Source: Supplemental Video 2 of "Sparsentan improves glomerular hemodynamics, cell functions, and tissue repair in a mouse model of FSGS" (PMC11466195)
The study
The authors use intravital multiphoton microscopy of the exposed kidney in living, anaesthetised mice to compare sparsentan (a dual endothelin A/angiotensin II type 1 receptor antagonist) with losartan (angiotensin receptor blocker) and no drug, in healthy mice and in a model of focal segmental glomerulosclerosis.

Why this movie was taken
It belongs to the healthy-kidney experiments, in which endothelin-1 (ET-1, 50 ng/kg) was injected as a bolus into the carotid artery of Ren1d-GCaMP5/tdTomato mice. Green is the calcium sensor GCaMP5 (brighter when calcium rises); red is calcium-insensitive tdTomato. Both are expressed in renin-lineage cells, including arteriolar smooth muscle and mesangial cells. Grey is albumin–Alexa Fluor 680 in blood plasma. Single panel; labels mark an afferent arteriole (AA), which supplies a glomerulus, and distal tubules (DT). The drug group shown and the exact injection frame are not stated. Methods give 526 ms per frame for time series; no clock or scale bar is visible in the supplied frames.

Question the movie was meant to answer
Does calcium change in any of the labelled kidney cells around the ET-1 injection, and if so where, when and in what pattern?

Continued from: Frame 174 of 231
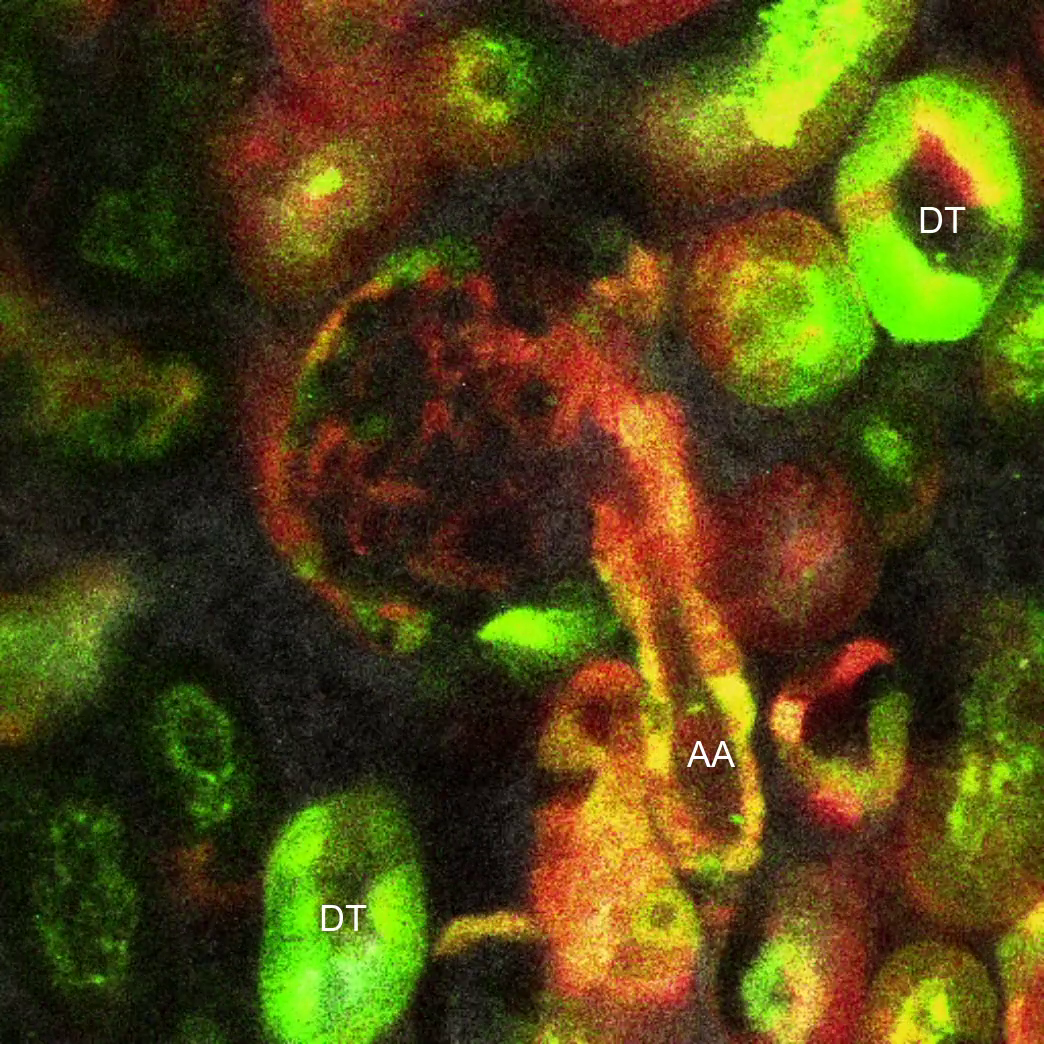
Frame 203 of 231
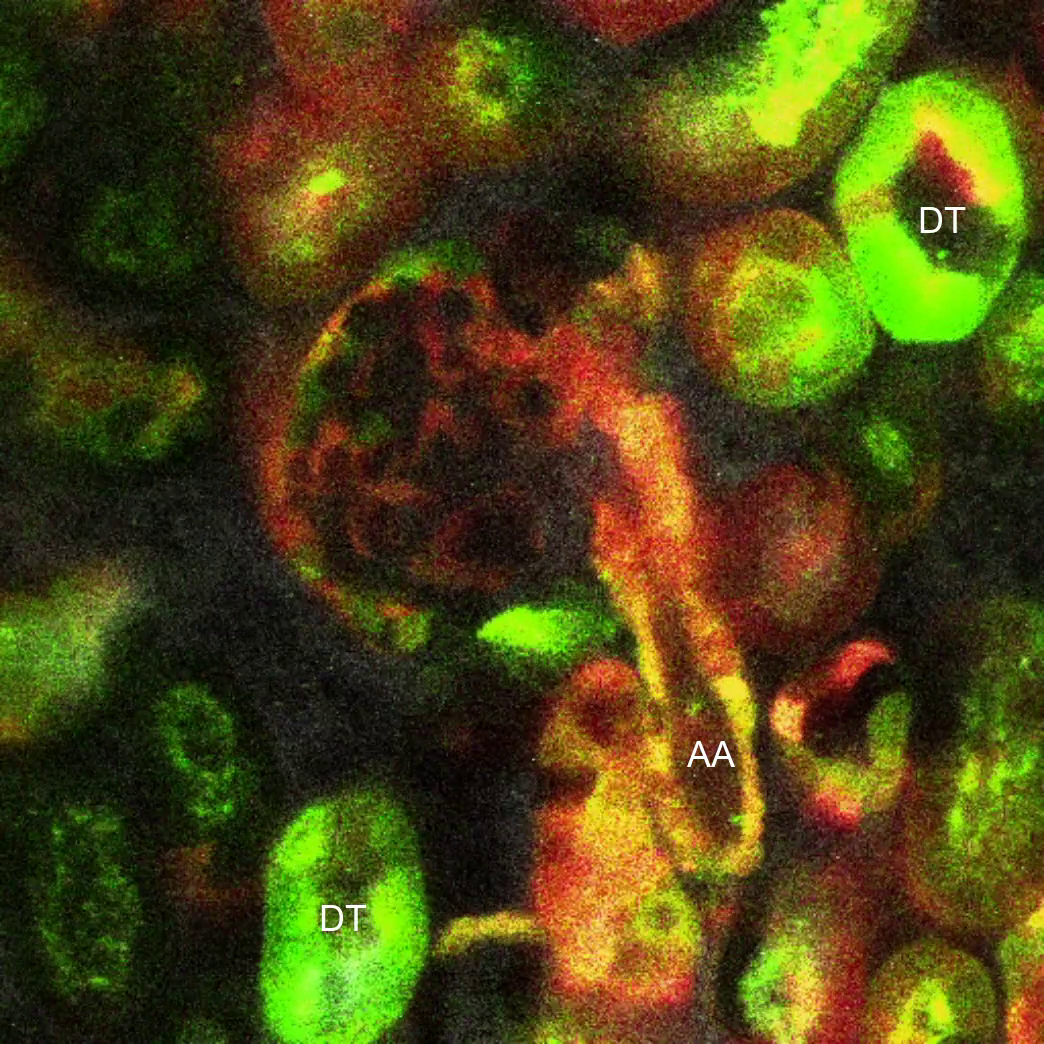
The system is nearing a plateau: the arteriole stays constricted while its upstream calcium rises and falls, and the distal tubules keep their signal. The outer-wall muscle cell near the label dims, flashes again about 8 s into this interval, and then loses GCaMP5 once more, and the far upstream end continues to burst. The lumen beside the flashing cell widens only very slightly between events. Shortening therefore outlasts each calcium peak, as it did near the glomerulus. Repeated pulses arriving before the muscle can relax may be enough to hold tone, with slow myosin dephosphorylation or Rho-kinase sensitisation as possible helpers.

The upper distal tubule stays intensely bright on both sides of the narrow lagging cell. That cell is still climbing, with GCaMP5 now about double its starting level while tdTomato is slightly lower, so it responds slowly rather than failing to respond. In the lower tubule, the opposite wall creeps higher. The first-responding wall is a little dimmer, but it has been declining slowly with its tdTomato since its peak, so bleaching explains this as well as recovery does. The curved cell and the vascular-pole cluster rise further. Mesangial strands show no clear burst, so the strong visible responses remain arteriolar and tubular.

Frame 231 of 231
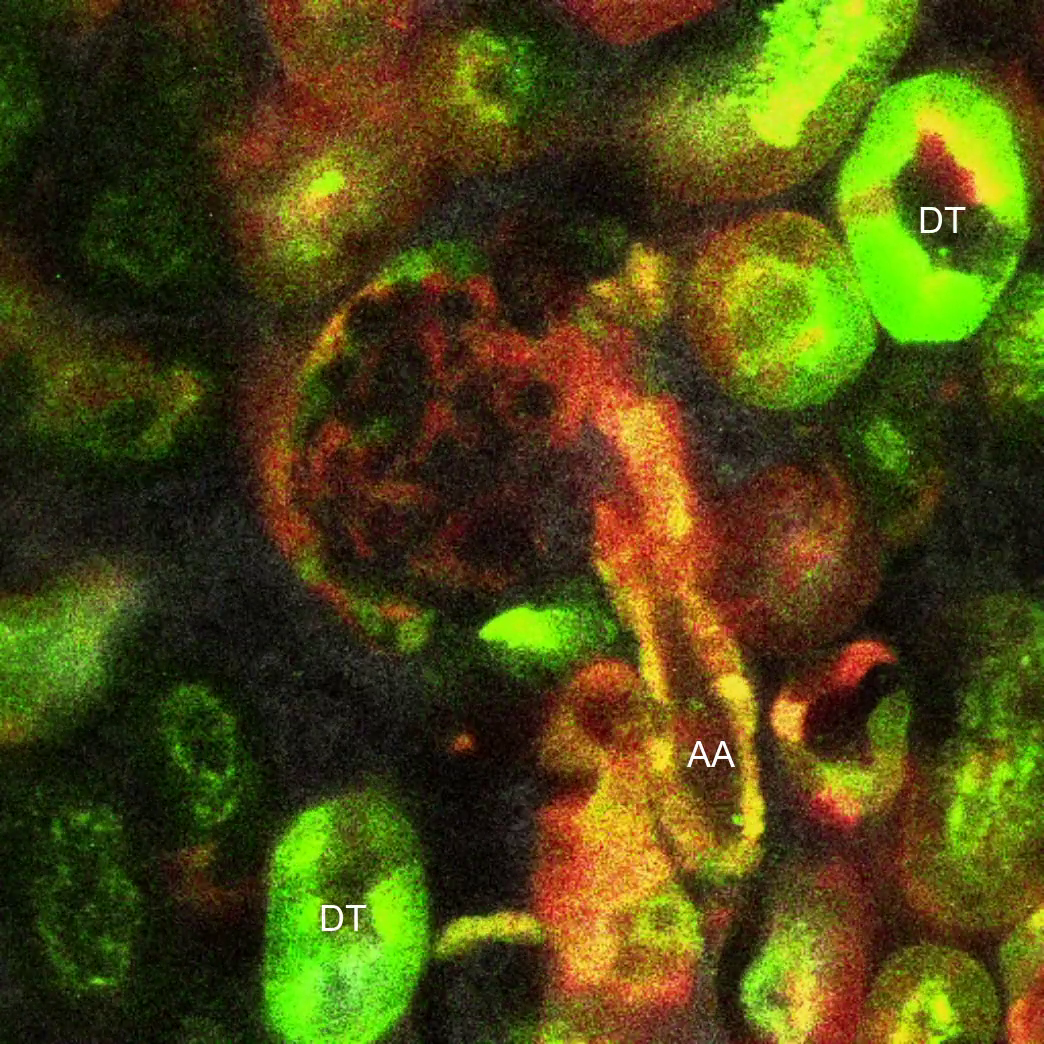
The arteriole and both distal tubules hold their plateau through these last 15 s. The glomerular end of the arteriole stays nearly shut with a modest, steady GCaMP5 signal, and the upstream lumen does not clearly reopen. Far upstream muscle is still active, with two more bursts. Contraction is therefore being maintained by small recurring calcium events upstream and by little visible calcium change at the glomerular end. It would be expected to keep glomerular pressure and filtration low, though neither is measured here.

Both distal tubules remain bright, and the narrow cell in the upper one has risen until GCaMP5 at least matches its tdTomato, so the ring is almost complete. The first-responding wall of the lower tubule barely changes. Sustained calcium entry remains likely, though a saturated signal in the brightest patch could hide a slow decline. The curved cell beside the lower tubule and the cluster at the vascular pole are now several times brighter in GCaMP5 than at the start, with nearly unchanged or only slightly higher tdTomato, so they are slow responders.

Across about two minutes, arteriolar narrowing and upstream muscle calcium preceded the tubular rise, so the tubules may be responding to ET-1 directly or to the altered flow. Mesangial strands never flashed; their dim GCaMP5 crept up slowly, and so did the background around them, so a small rise cannot be excluded.

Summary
The afferent arteriole's smooth muscle sets blood inflow to the glomerulus. Calcium activates myosin in this muscle, and ET-1 is known to drive that pathway. At 526 ms per frame, the arteriole began relaxed. At about 11.5 s its glomerular end thickened abruptly and lost about 30% of its lumen within 3 s; by about 50 s that lumen could hardly be resolved. GCaMP5 there rose only about a third. The far upstream muscle brightened about threefold at 19 s, then kept bursting every several seconds to the end. Muscle nearer the label flashed at about 47-50 s and again at 80-90 s, and the lumen narrowed beside it each time. The lumen stayed narrow to the end (121 s).

The distal tubule below the glomerulus raised calcium from about 22 s. The signal spread down one wall by 45 s, then to the opposite wall. The upper tubule began at about 35 s in one patch and 41 s in another, and was nearly a complete ring by 90 s. Both stayed bright to the end. Albumin signal fell in the tuft from the moment of constriction, which fits reduced inflow. Plasma between the tubules dimmed with it, so lower downstream flow, dye loss or dilution may contribute.

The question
Largely answered for where, when and in what pattern. Arteriolar muscle responds first: a small rise at the glomerular end at frames 22-29, a strong upstream transient peaking at frame 37, then recurring local pulses (including frames 90-97 and 152-190). Calcium then rises in both labelled distal tubules, the lower from about frame 42 and the upper from about frame 68. It spreads in patches and persists to frame 231. A thin curved cell near the lower tubule and a cluster at the vascular pole rise slowly from about frames 93-104. One cell in a profile beside the arteriole, probably a tubule, loses calcium between frames 106 and 138. Mesangial cells inside the tuft show no burst; a dim, slow creep there is hard to separate from rising background.

The injection frame is unknown, so these frames cannot give latencies from injection or prove that ET-1 was the cause. In the study's other supplemental movie, arterioles in the control, sparsentan and losartan panels all brighten about five- to sixfold. Its stimulus was not stated in the material available here, and the drug group of the present movie is unknown, so the two do not amount to a drug comparison.

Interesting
1. The glomerular end of the arteriole closes with only about a 30% GCaMP5 rise, while upstream muscle flashes threefold and then pulses. The other movie shows that this sensor can report a large rise at the glomerular end. This could mean calcium sensitisation, a regional difference in ET-1 sensitivity, or less sensor in these particular cells. Confidence is moderate. Rho-kinase inhibition and ratio measurements in perfused arterioles would test it.

2. Tubular calcium starts in separate patches, spreads over tens of seconds and reaches one narrow cell last, as a slow climb. ATP or gap-junction relay from scattered sensitive cells is possible. I am confident of the pattern, not the mechanism. Purinergic or gap-junction blockers, ET receptor blockers, and staining for cell type could distinguish these.

3. The curved cell near the lower tubule gains about sevenfold in GCaMP5 and the vascular-pole cluster about sixfold, with tdTomato nearly steady, so tdTomato fading does not explain it. They may be vessel-wall or extraglomerular mesangial cells responding late. Confidence in the rise is high, in the identity low. Meanwhile the cell beside the arteriole drops to about a quarter of its earlier GCaMP5 in about 17 s. Vehicle-injected controls and post-imaging immunostaining would show what these cells are and whether both changes depend on ET-1.

